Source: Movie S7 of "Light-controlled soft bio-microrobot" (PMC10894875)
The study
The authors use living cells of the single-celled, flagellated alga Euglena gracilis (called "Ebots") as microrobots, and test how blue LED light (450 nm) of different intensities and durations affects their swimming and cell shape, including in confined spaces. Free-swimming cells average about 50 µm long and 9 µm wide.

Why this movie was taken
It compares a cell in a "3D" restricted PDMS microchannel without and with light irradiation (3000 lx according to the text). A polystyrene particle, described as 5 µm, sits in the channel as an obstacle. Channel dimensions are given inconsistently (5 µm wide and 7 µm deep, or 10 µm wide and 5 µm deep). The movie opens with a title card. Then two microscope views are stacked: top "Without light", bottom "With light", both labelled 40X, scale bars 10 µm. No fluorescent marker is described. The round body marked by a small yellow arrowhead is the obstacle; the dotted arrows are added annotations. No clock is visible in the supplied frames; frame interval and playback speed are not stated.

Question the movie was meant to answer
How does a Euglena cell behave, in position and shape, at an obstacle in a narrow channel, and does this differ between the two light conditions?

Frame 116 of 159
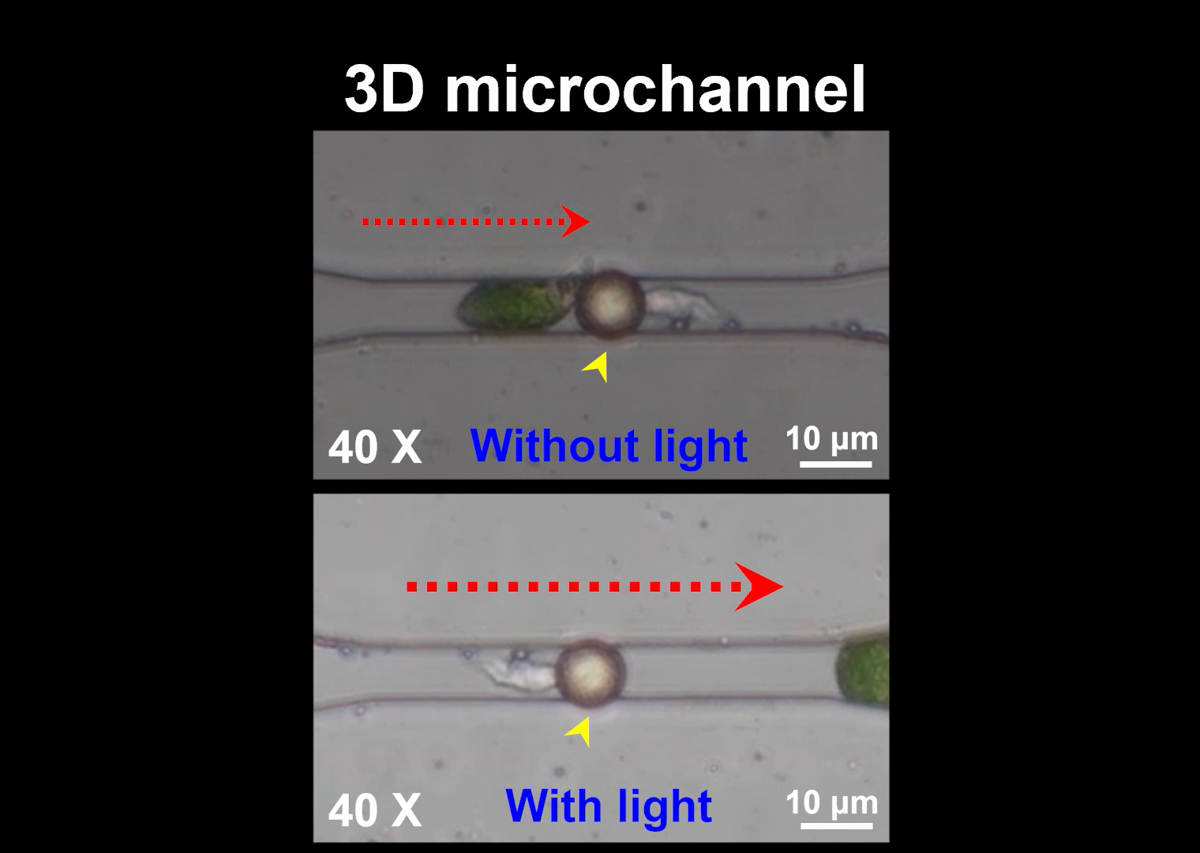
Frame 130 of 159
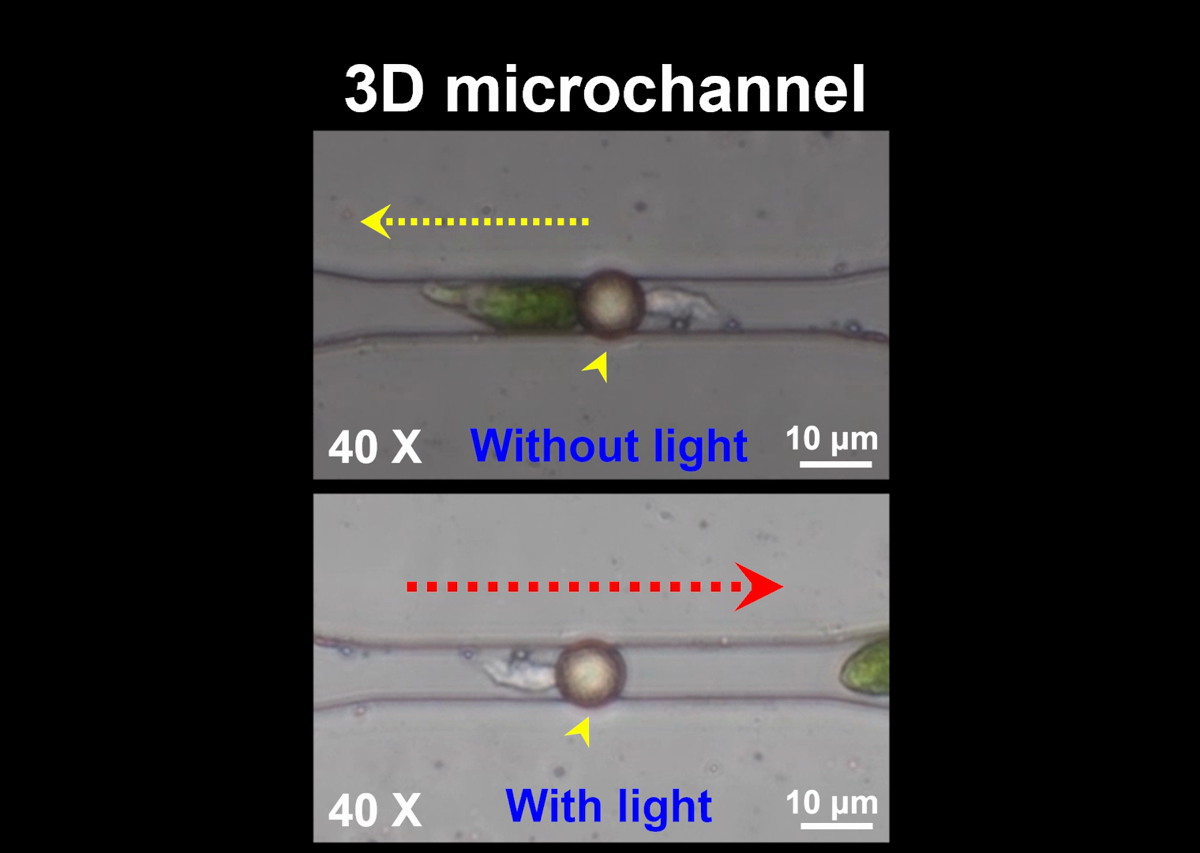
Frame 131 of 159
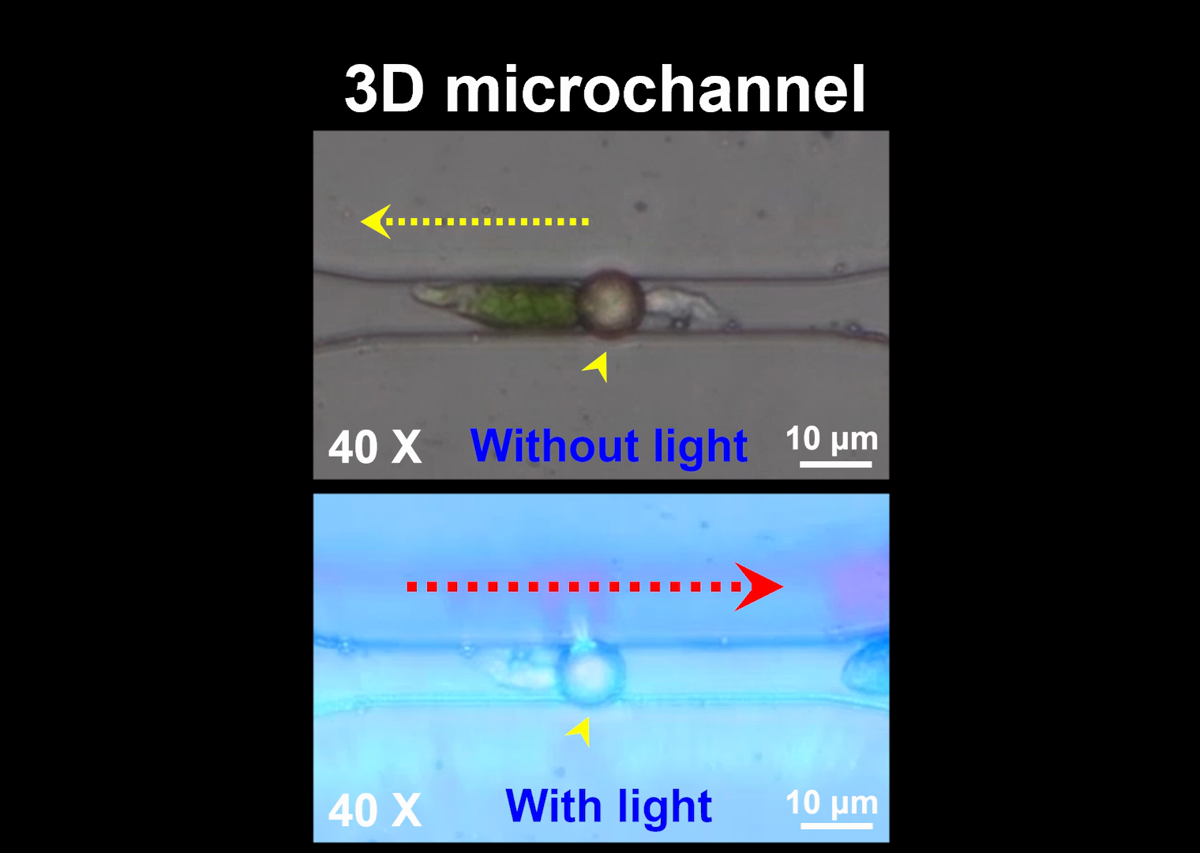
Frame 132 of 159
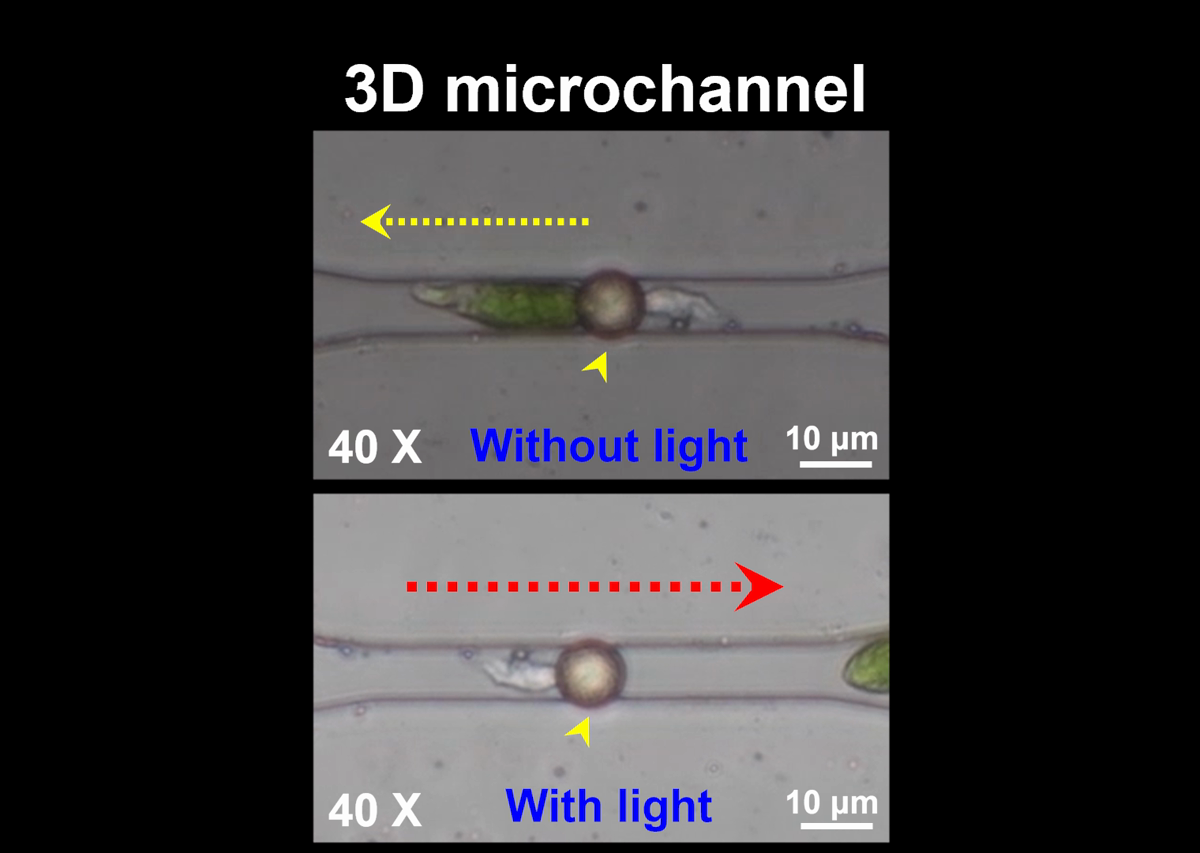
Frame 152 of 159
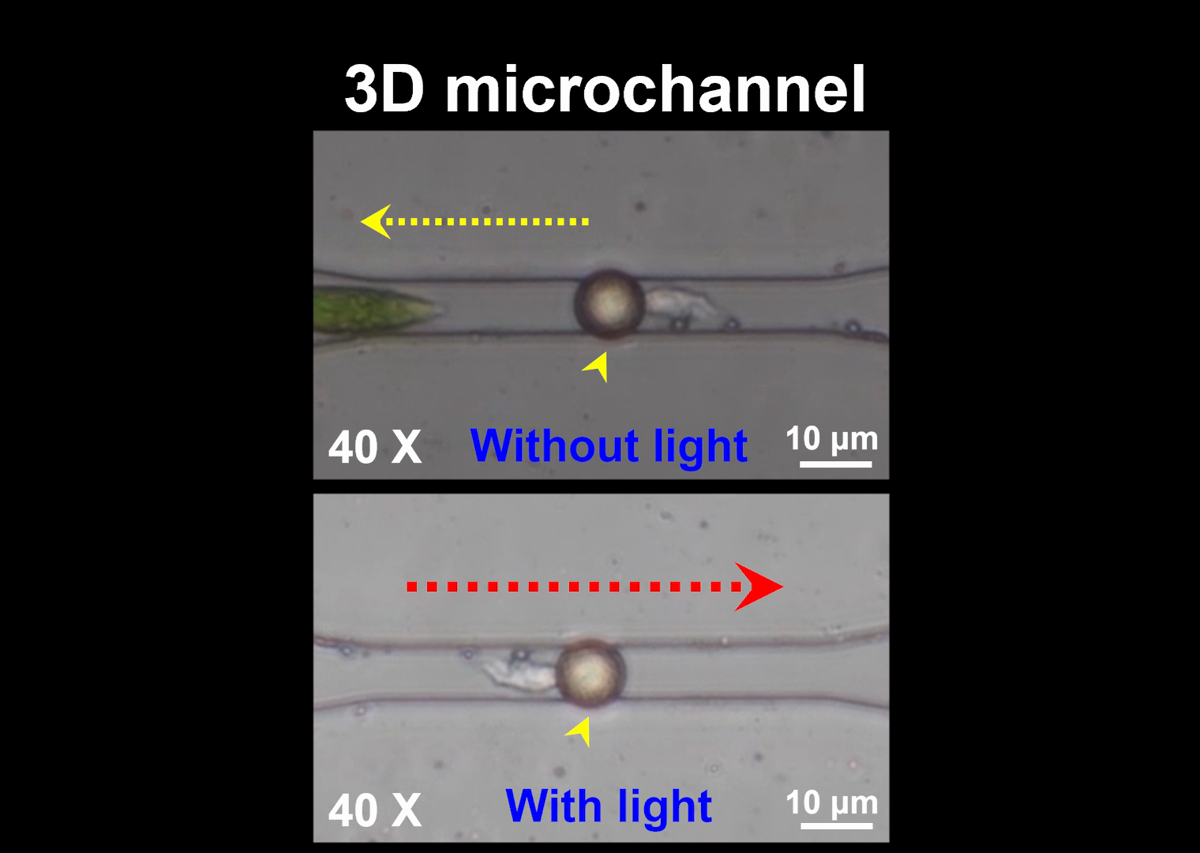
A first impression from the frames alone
Cell probably reverses front and rear within a channel about one cell width wide by folding while compact. Seen: at 113-116 the pale process with a reddish patch faces the particle. The cell rounds up (118), a pale process then opens toward the entrance (122-132), the green end lies flat against the particle, and the cell finally leaves with a pointed tail trailing. Inference: the eyespot-bearing front folded round inside the compact body, so this is a true turn and not backing out. Metaboly is known to allow large reshaping, but as a way to turn round in a dead end it deserves study. The alternative is a tail extending toward the entrance while the front stays at the particle.

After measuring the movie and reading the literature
Blocked Euglena swaps head and tail in channel
In both of the two unlit Euglena cells seen to be stopped in a narrow channel (one by a bead, one at a bend), the cell shortened, its front end came round to face the way it had come, and it then left in that direction; how the front came round cannot be seen.

Three things could not be tested: the route of the turn, its cause, and whether the paper's Figs S11 and S12 already picture it. What follows rests on two cells.

Euglena is lopsided: the front is colourless and carries the flagellum and a red eyespot, and the rear tapers to a point (established knowledge). The unlit cell enters front first and stops at a bead. Through frame 116 the colourless, reddish end is at the bead. The cell shortens into a plug that fills the channel (117-119). From 120-121 a colourless process opens toward the entrance, and the end against the bead is green. It shortens again, re-extends with the reddish patch still on the entrance side, and by 150-153 a plain tail trails behind it. The first reader's observation is right, and a true turn is well supported.

The chlorophyll-free gap at the entrance end rose from 1-3 µm (108-116) to 6-9 µm in most of 126-136, and that at the bead end fell from 2-4 µm to under 1 µm at 120-134. But the ranges overlap elsewhere: 2.1-2.8 µm at the entrance at 121-125, 5.1 µm at 105-107 before the turn, and up to 2.1 µm at the bead at 135-140. The visible process and red patch carry the argument.

In Movie S8 an unlit cell held at a bend shows its clear front toward the bend through 145, is compact at 146-149, shows its front toward the entrance from 150, and swims out front first. That makes 2 of 2 blocked unlit cells. Speaking against a simple rule, at least four other compactions in S7 (84-88, 104, 109-111, 138-145) did not turn the cell, and the unblocked S6 cell kept its front ahead in all sampled frames. Compaction may permit a turn but does not force one (inference).

Images repeat, so 116 to 120 holds only three distinct views. A slide of the front along the upper wall fits; a roll in depth is open. The tip crosses the wall line in both movies, so the cell has some room beyond the channel, and 'within one cell width' is not established.

The paper already says that the cell shrank to a sphere and 'turned back'. Tight folding to turn in a dead-ended capillary was described for Paramecium a century ago, as cited in PMC4052044. What is left as new is small: exchange of ends in Euglena, in two cells. Faster imaging of a marked front in sealed channels of graded width would settle the route.

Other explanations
1. Tail extended toward the entrance, front still at the bead (~4%). For: a pale tail pointed to the entrance at 105-107 (gap 5.1 µm). Against: that tail was blurred and green-tinted without a process; the later one is colourless, long and reddish at its base, and re-extends reddish at 146-148.
2. Backing out tail first (~2%). Against: the trailing end at 150-153 is a plain taper like the rear in 18-22. The jump at 149->150 hides the start.
3. Splice or another cell (~2%). Against: bead, debris and wall marks unchanged and cell position continuous at 116-121.
4. As a modifier of the true turn: room outside the channel was used, so it is not a turn in one cell width (~40%). For: the tip crosses the wall line in S7 at 98-100 and 113-116 and in S8 at 137-145; the bead is wider than the channel; the paper calls its 2D channel 'uncovered'. Against: the compact outline at 117-120 lies between the walls.
5. As a route for the true turn: roll or somersault in depth instead of an in-plane fold (~35%). Not separable in one focal plane.

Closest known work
PMC10894875 (source, opened): reports that these cells shrink to a sphere and turn back. Left over: that the ends are exchanged and that the front leads again, and that not every compaction does it.
PMC4052044 (opened in passages), nearest outside: cites Smith 1908 and Day and Bentley 1911 for Paramecium that 'folded up its own body very tightly and successfully turned in the confined space'; its own cells, in 0.08 mm capillaries about twice body width, backed up instead. Same: a single cell turning by deformation in a dead end. Differs: a ciliate, not a Euglena plug filling its channel. 
PMC6283989 (EuMoBot; abstract listing only): euglenoid shape change as locomotion. 
From memory, not found or opened: Noselli et al. 2019, Nature Physics, Euglena crawling by metaboly in confinement; whether it shows turning is untested.

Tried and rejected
First outline measurement failed: the entrance edge locked to 313 px. End-greenness contrast moved the right way but also changed at 96-100 when the tip lay by the bead, so not used. R-G maps could not follow the eyespot through 117-119. First S8 crops missed the cell (redone in 26, 27). No light effect on turning is claimed: one cell per condition, and no lit cell was held up to the end. No speeds or times: no clock and repeated images.

